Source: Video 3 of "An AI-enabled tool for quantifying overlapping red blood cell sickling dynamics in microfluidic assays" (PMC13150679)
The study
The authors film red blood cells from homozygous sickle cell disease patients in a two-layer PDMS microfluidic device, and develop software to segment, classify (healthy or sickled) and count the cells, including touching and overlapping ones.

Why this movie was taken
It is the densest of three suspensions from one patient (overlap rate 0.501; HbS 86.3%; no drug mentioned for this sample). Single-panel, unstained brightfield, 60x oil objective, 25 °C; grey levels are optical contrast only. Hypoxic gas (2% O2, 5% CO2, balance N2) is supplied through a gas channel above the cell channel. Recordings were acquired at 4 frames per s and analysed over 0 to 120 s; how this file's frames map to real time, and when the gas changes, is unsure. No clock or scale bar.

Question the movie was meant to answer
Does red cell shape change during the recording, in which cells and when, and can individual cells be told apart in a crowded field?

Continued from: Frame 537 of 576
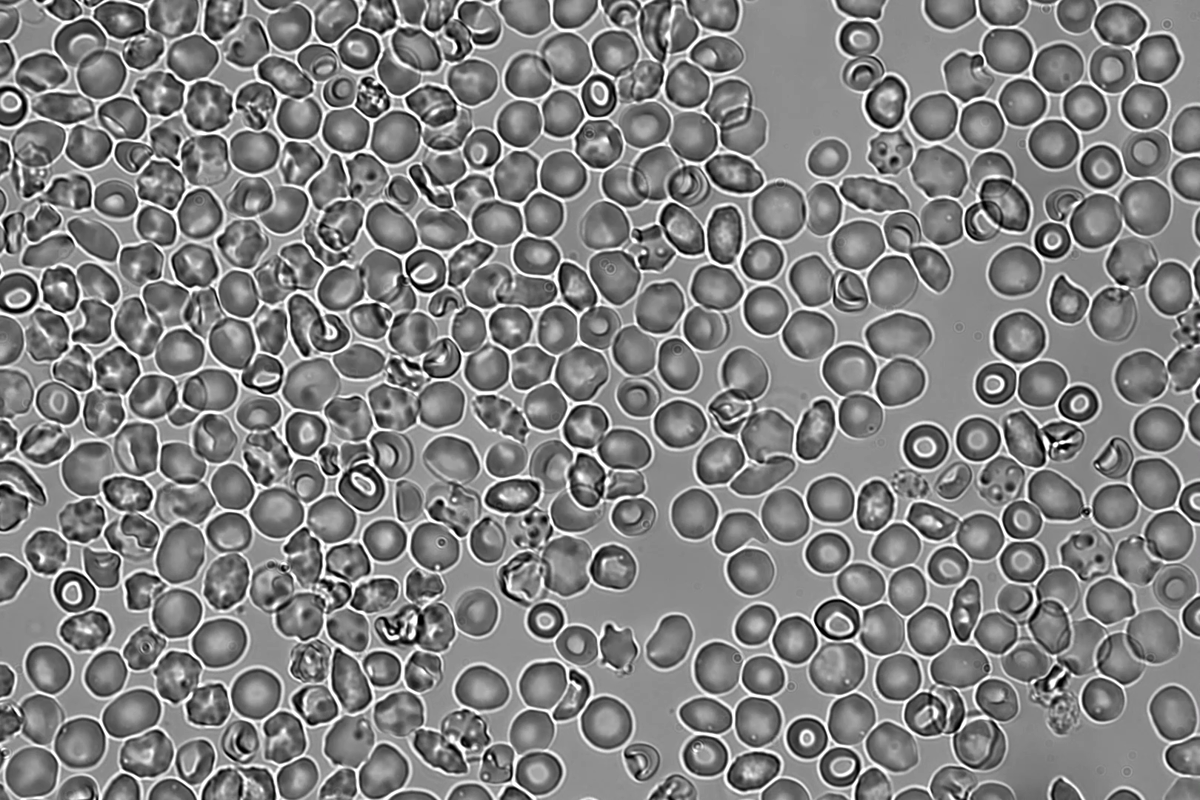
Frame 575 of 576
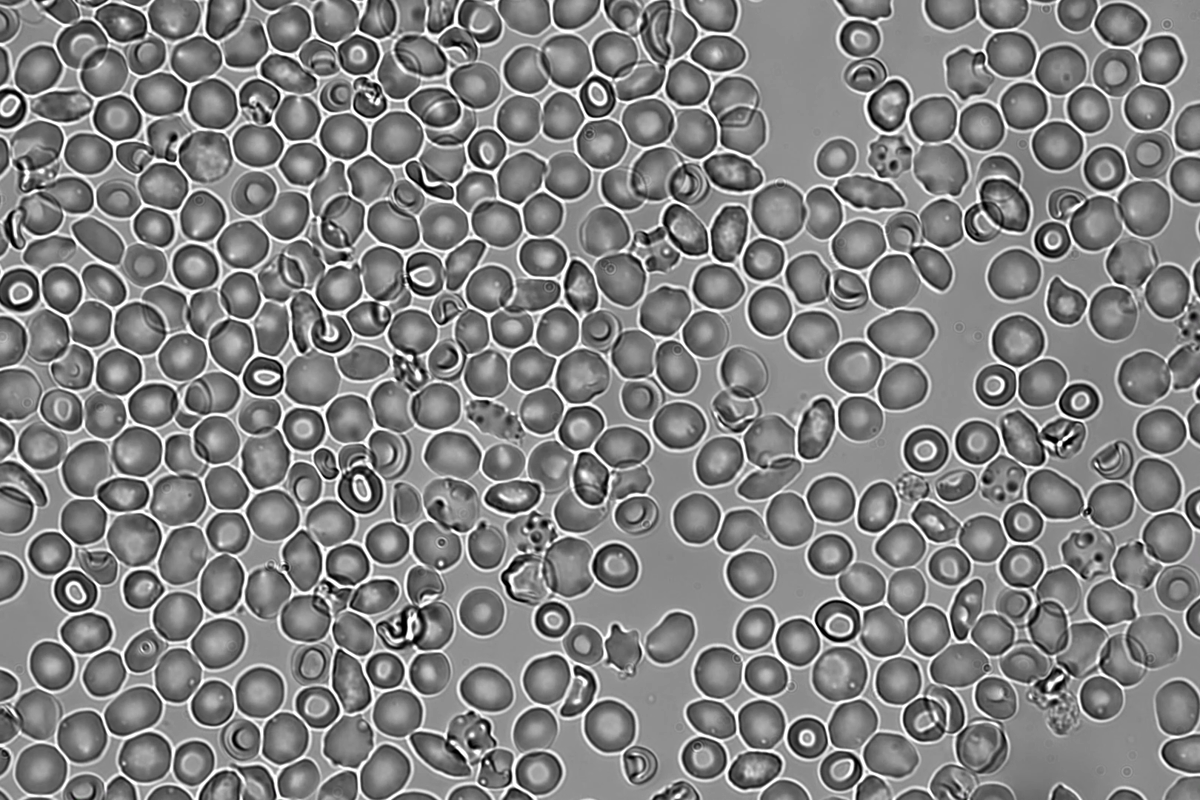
HbS polymer has now probably melted in nearly all the cells, because recovery completes its sweep through the packed sheet. Most remaining mottled cells there smooth out within about the first half of the interval. The side nearer the looser field leads, which again fits slower oxygen refilling deep in the crowd, or uneven gas delivery. Several cells round up while their interiors are still faintly patchy, as if the membrane skeleton springs back once the gel softens and the last fibre domains then dissolve. One dark, mottled oval cell lags, clearing around mid-interval. It was among the first in its part of the sheet to sickle, which fits concentrated haemoglobin that gels early and melts late.

The field then barely changes. Restored discs press into polygons, and many regain dimples or cups, so their membranes stayed elastic. Spotted, spiky, crumpled and some elongated cells persist. They were abnormal in the first frame too, which favours lasting membrane remodelling over residual polymer. The large, finely speckled cell carried the same specks at the start, so these belong to its oxygenated state; it may be a reticulocyte. With the mottling gone, overlapping outlines are easier to trace again.

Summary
Deoxygenated HbS polymerises after a cell-specific nucleation delay, and the fibres stiffen and distort the cell. Times in brackets assume 4 frames per s, which is unconfirmed. Most cells began as smooth discs, alongside a minority already abnormal. The first conversions appeared at about frames 60–70 (15–18 s). Half of the eventual texture change was reached near frame 118 (30 s) in the looser field and frame 184 (46 s) in the far third of the packed sheet. Late conversions slowed towards a near-plateau around frames 357–393 (89–98 s), but some pale and large discs were still gelling up to about frame 500. Each cell usually stayed smooth and then changed within a short step, as expected for slow nucleation followed by rapid fibre growth.

From about frame 510 (128 s), sickling reversed, probably because oxygen returned. The paper's other recordings reverse at similar frame numbers, which suggests a programmed gas change. The looser field recovered first, in about 20 frames against 120 for sickling, and the sheet was nearly clear by about frame 555 (139 s). Most cells regained smooth discs, dimples or cups, so their membranes had stayed elastic.

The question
The movie answers this partly. Shape change is clear: frames 1, 207 and 357 show smooth discs becoming mottled and scalloped, and frame 575 shows them restored. Cells in the looser field changed first, the sheet lagged, and large smooth discs changed last or not at all; the disc beside the gap never visibly sickles. Order is well resolved in frames, but absolute timing and gas switching are not.

Most single or lightly overlapping cells can be told apart, especially at frames 1 and 575. Tight clusters stay ambiguous, and mottling worsens this at frames 207–391. Shape alone may also misclassify cells that gel without crumpling.

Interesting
1. *First to sickle, last to recover.* Among 159 tracked cells, those that sickled earlier within a region recovered later (rank correlation −0.4 to −0.8). Concentrated haemoglobin would do both. Fairly sure of the pattern, less of the cause. Test with single-cell haemoglobin mass and volume, and HbF staining.

2. *Crowding may buffer oxygen.* The sheet lagged in both sickling and recovery. The sparse and medium recordings, probably of the same patient, reached half-sickling near frames 73 and 79 against about 155 here, and half-recovery near 505 and 511 against 531. The medium field shows little gradient across it, which argues against fixed uneven gas delivery. Moderately sure; a fairly crowded sample, probably from another patient, sickled by frame 79, so density is not the whole story. Test with an oxygen-sensing film and reversed gas flow.

3. *Polymer can smooth a wrinkled cell.* A small spiny cell became a slender smooth rod between frames 285 and 345 and a spiny cell again by about frame 525; an elongated cell beside the gap lost and regained its lumpy outline. Aligned fibres may stretch the membrane, while its abnormal resting shape is kept elsewhere, as in the spotted and spiky cells that also return. Sure of the rod, less of the cause. Test with polarised light across repeated cycles and spectrin labelling.

